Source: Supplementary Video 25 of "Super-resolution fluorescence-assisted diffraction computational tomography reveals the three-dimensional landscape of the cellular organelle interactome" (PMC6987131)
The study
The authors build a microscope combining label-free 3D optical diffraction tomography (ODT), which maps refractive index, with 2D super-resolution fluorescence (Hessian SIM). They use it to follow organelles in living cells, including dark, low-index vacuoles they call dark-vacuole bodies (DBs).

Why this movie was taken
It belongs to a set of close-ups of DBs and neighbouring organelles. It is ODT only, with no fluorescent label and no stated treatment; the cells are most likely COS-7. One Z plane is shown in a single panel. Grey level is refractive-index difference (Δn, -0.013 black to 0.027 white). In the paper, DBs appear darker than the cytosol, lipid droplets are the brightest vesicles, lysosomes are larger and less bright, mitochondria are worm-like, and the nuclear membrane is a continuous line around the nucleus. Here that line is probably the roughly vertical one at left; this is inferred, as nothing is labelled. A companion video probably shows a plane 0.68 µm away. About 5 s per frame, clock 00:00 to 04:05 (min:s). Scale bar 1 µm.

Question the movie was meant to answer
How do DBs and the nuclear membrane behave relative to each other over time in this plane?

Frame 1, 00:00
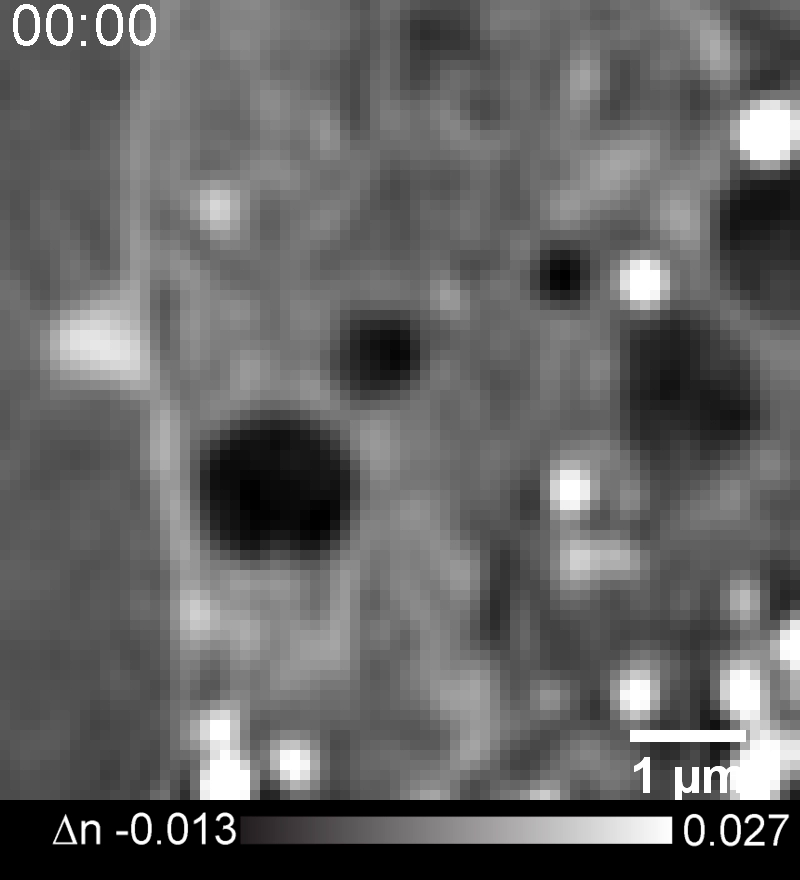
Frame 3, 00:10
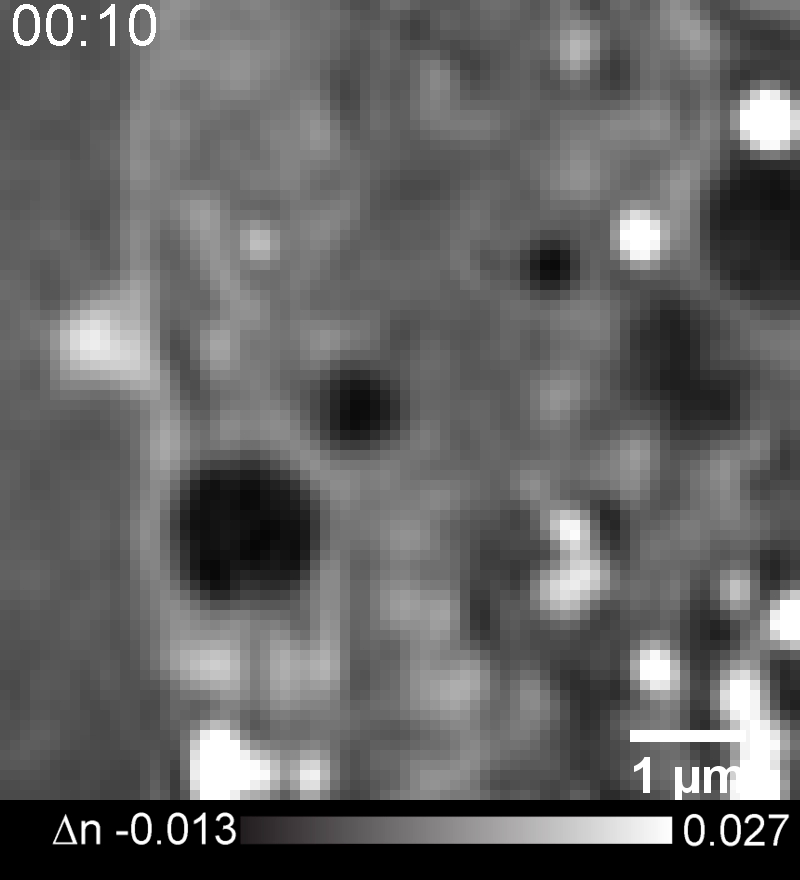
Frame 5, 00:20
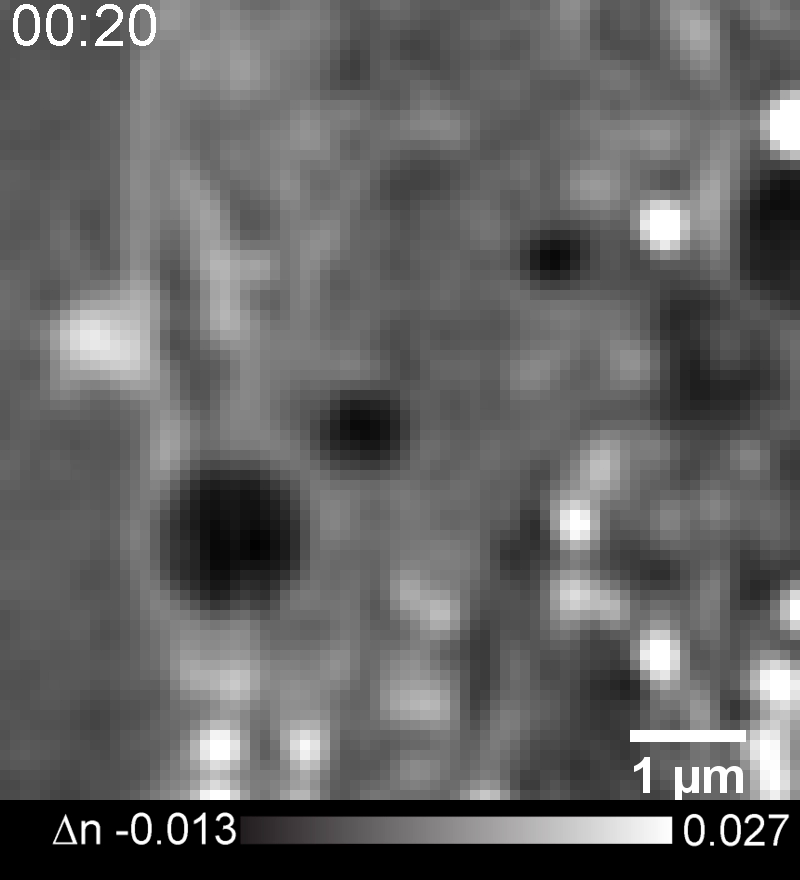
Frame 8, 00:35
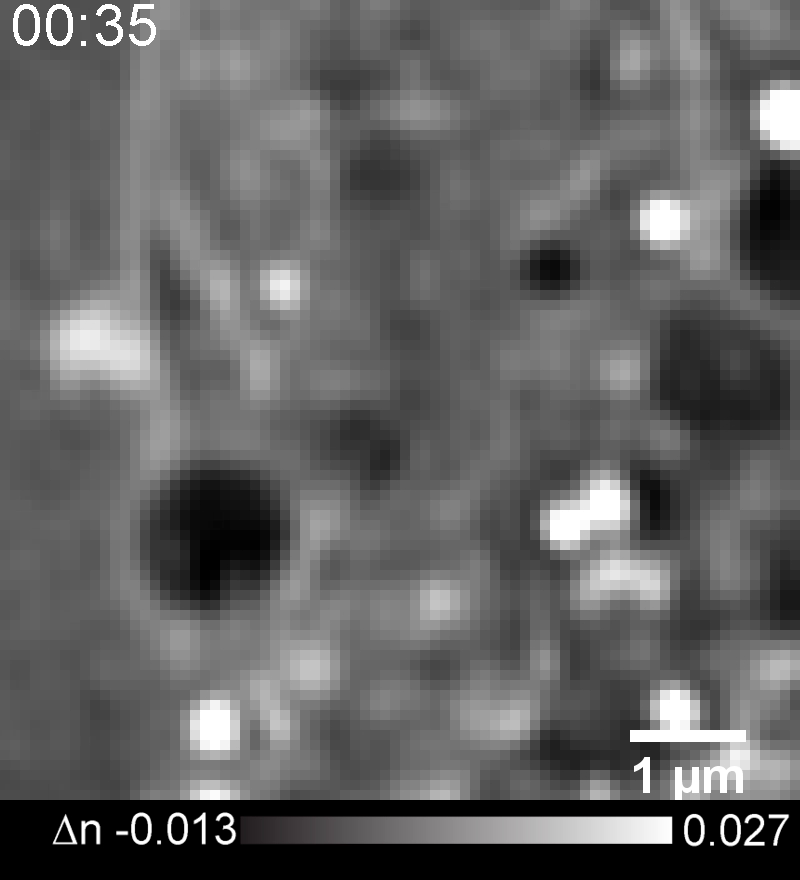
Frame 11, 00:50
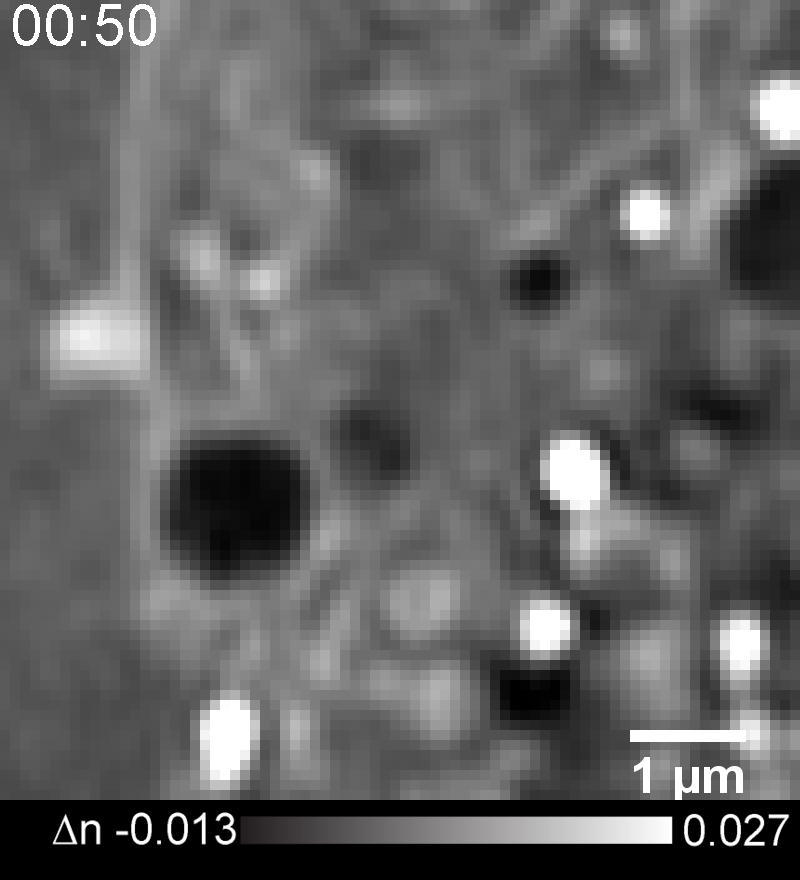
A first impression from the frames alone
The two nearest DBs keep a nearly fixed spacing while one swings around the other. Seen: by eye from the sheets, their centres stay about 1.3-1.55 µm apart for four minutes, and about 1.3-1.4 µm after 02:15. The line joining them meanwhile rotates back and forth by roughly 50 degrees: about 50 degrees from the perpendicular to the nucleus at 00:00, near 15 at 01:20, above 40 at 01:45-02:10, near 5 at 03:30. Each DB moves 0.2-0.4 µm in single 5 s steps, so independent neighbours should vary more in distance. The notes describe them as driven separately, yet only direction, not distance, looks free. Inference: they may be joined by a membrane contact or short tether, pressed together through a thin cytoplasmic layer, or caged in one mesh. The apparent 0.3 µm gap is near the rim seen around every DB, so touching is possible.

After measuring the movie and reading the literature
Two vacuoles move together, mitochondrion seen between them
In one cell, one pair of fluid-filled vacuoles next to the nucleus keeps almost the same distance for four minutes, each following the other's approach and retreat but swinging freely sideways, and a mitochondrion is seen between them in the neighbouring focal plane; whether it holds them together is untested.

What cannot be settled comes first: nothing here is labelled, the full 3D stack is not available, and this is one pair in one cell. The motion is measured; its cause is not.

Two dark vacuoles (DBs) beside the nucleus, a large one (A) and a middle one (B), were said to keep their spacing while one swings around the other. Tracking confirms it in 50 of 50 frames. Their centres stay 1.27-1.55 µm apart (SD 0.08) while the joining line ranges over 49°. There are two levels rather than one: about 1.5 µm when tilted, about 1.3 otherwise. Pairs including the third DB vary about three times more, and none of 41 time-shifted versions is as steady.

How they move says more. Their steps correlate at 0.91 along the joining axis and 0.10 across it; A and the third DB show no such link. When A retreats, B follows in 15 of 16 steps, and by as much, which pushing alone does not give. The companion plane, 0.68 µm away, repeats this for the same pair. No independent pair does (0 of 1).

The reader offered a tether, a thin cytoplasmic layer or a cage. The companion movie adds a candidate: a worm-like structure enters or crosses the gap in most frames by eye. The gap is brighter there in 49 of 50 frames and 0.4-0.5 µm wide. Figure 5m arrows this structure as a mitochondrion touching A; the paper never mentions the second DB.

In Video 18 the one other pair, with nothing visible between, goes from about 2.1 to 0.8 µm apart and merges. A single contrast in a single plane cannot show that a spacer prevents fusion.

Several measurements go against the mitochondrial link. A ridge test beyond the discs found no difference between planes. Where the mitochondrion lies, gap brightness follows distance only weakly (0.33). A wider gap there would look brighter anyway. In some frames the filament only reaches the gap. The paper's typical DB-mitochondrion contact is 61 s, against 245 s here. A lipid droplet beside A is also coupled along its own axis (0.70), as a shared cytoplasmic pocket might produce.

I favour two DBs adhering to one mitochondrion (0.40), narrowly ahead of shared cytoplasm (0.33) and a direct or ER-borne tether (0.20). DB-mitochondrion contact is the paper's own result; the second DB and the coupled motion are what is left as new. The deciding test is a labelled 3D stack followed until the mitochondrion leaves.

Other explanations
1) Shared cage or local cytoplasmic flow, including viscous coupling in a thin layer (0.33). For: crowded site; the lipid droplet beside the large DB is coupled along its own axis too (0.70 vs 0.17 across; follows a retreat 14 of 18); time-shifting removes shared flow as well as a tether, so that null cannot separate them. Against: simple shared flow should couple sideways motion (only 0.10), A is uncoupled from the third DB, and the axis stays special while it turns 49°. 2) Direct DB-DB or ER-borne tether, mitochondrion incidental (0.20). For: retreat is followed; this plane shows no clear filament in the gap. Against: a structure lies in the gap in the lower plane; the one other pair, with no visible spacer in its plane, merges. ER is not resolved here. 3) Pure pushing by crowding (0.05). Against: 15 of 16 retreats followed. 4) Artefact (0.02). Against: independent plane agrees (step r 0.98-0.99 for A, 0.90-0.97 for B) and the reference is stable; the middle DB does shift in focus, but a small z shift changes 1.4 µm little (inference; 3D distance not measured).

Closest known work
Nearest: PMC6987131 (opened, source). Same cell and movie: it reports the DB-mitochondrion-LD complex, and a DB carrying a mitochondrion (Fig. 4f). Left as new: the second DB across the same mitochondrion, and the coupled-along, free-across motion. PMC8774281 (opened): lysosome-nanoparticle pairs identified by correlated motion and distance under 1 µm; similar logic, different objects, no radial/tangential split in the passages read. PMC8394768 (opened): its abstract covers endosome caging and aggregation; passages returned hold nothing on pairs. PMC8429648 (abstract only): ER-lysosome-mitochondrion three-way contacts. PMC4860415 (abstract only): tethers preceding endosome fusion.

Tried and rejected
Ridge test on the perpendicular bisector beyond the discs: bright in both planes (mean peak 136 vs 130), so it fails to support a plane-specific filament. Rim brightness by angle: gap is the darkest part of the rim in this plane (2 vs about 35-40 elsewhere) and 34 in the companion, but other parts of the companion rim reach 45-49; not decisive. Companion gap brightness against distance: weak (0.33). Focus proxy for the middle DB does not predict distance (0.13). B-C shows some sideways correlation (0.39), so neighbouring DBs are not wholly independent. A droplet in the notch below the DBs, tracked in frames 22-43, is there for part of the movie only and cannot be the lasting link. Drift rejected.

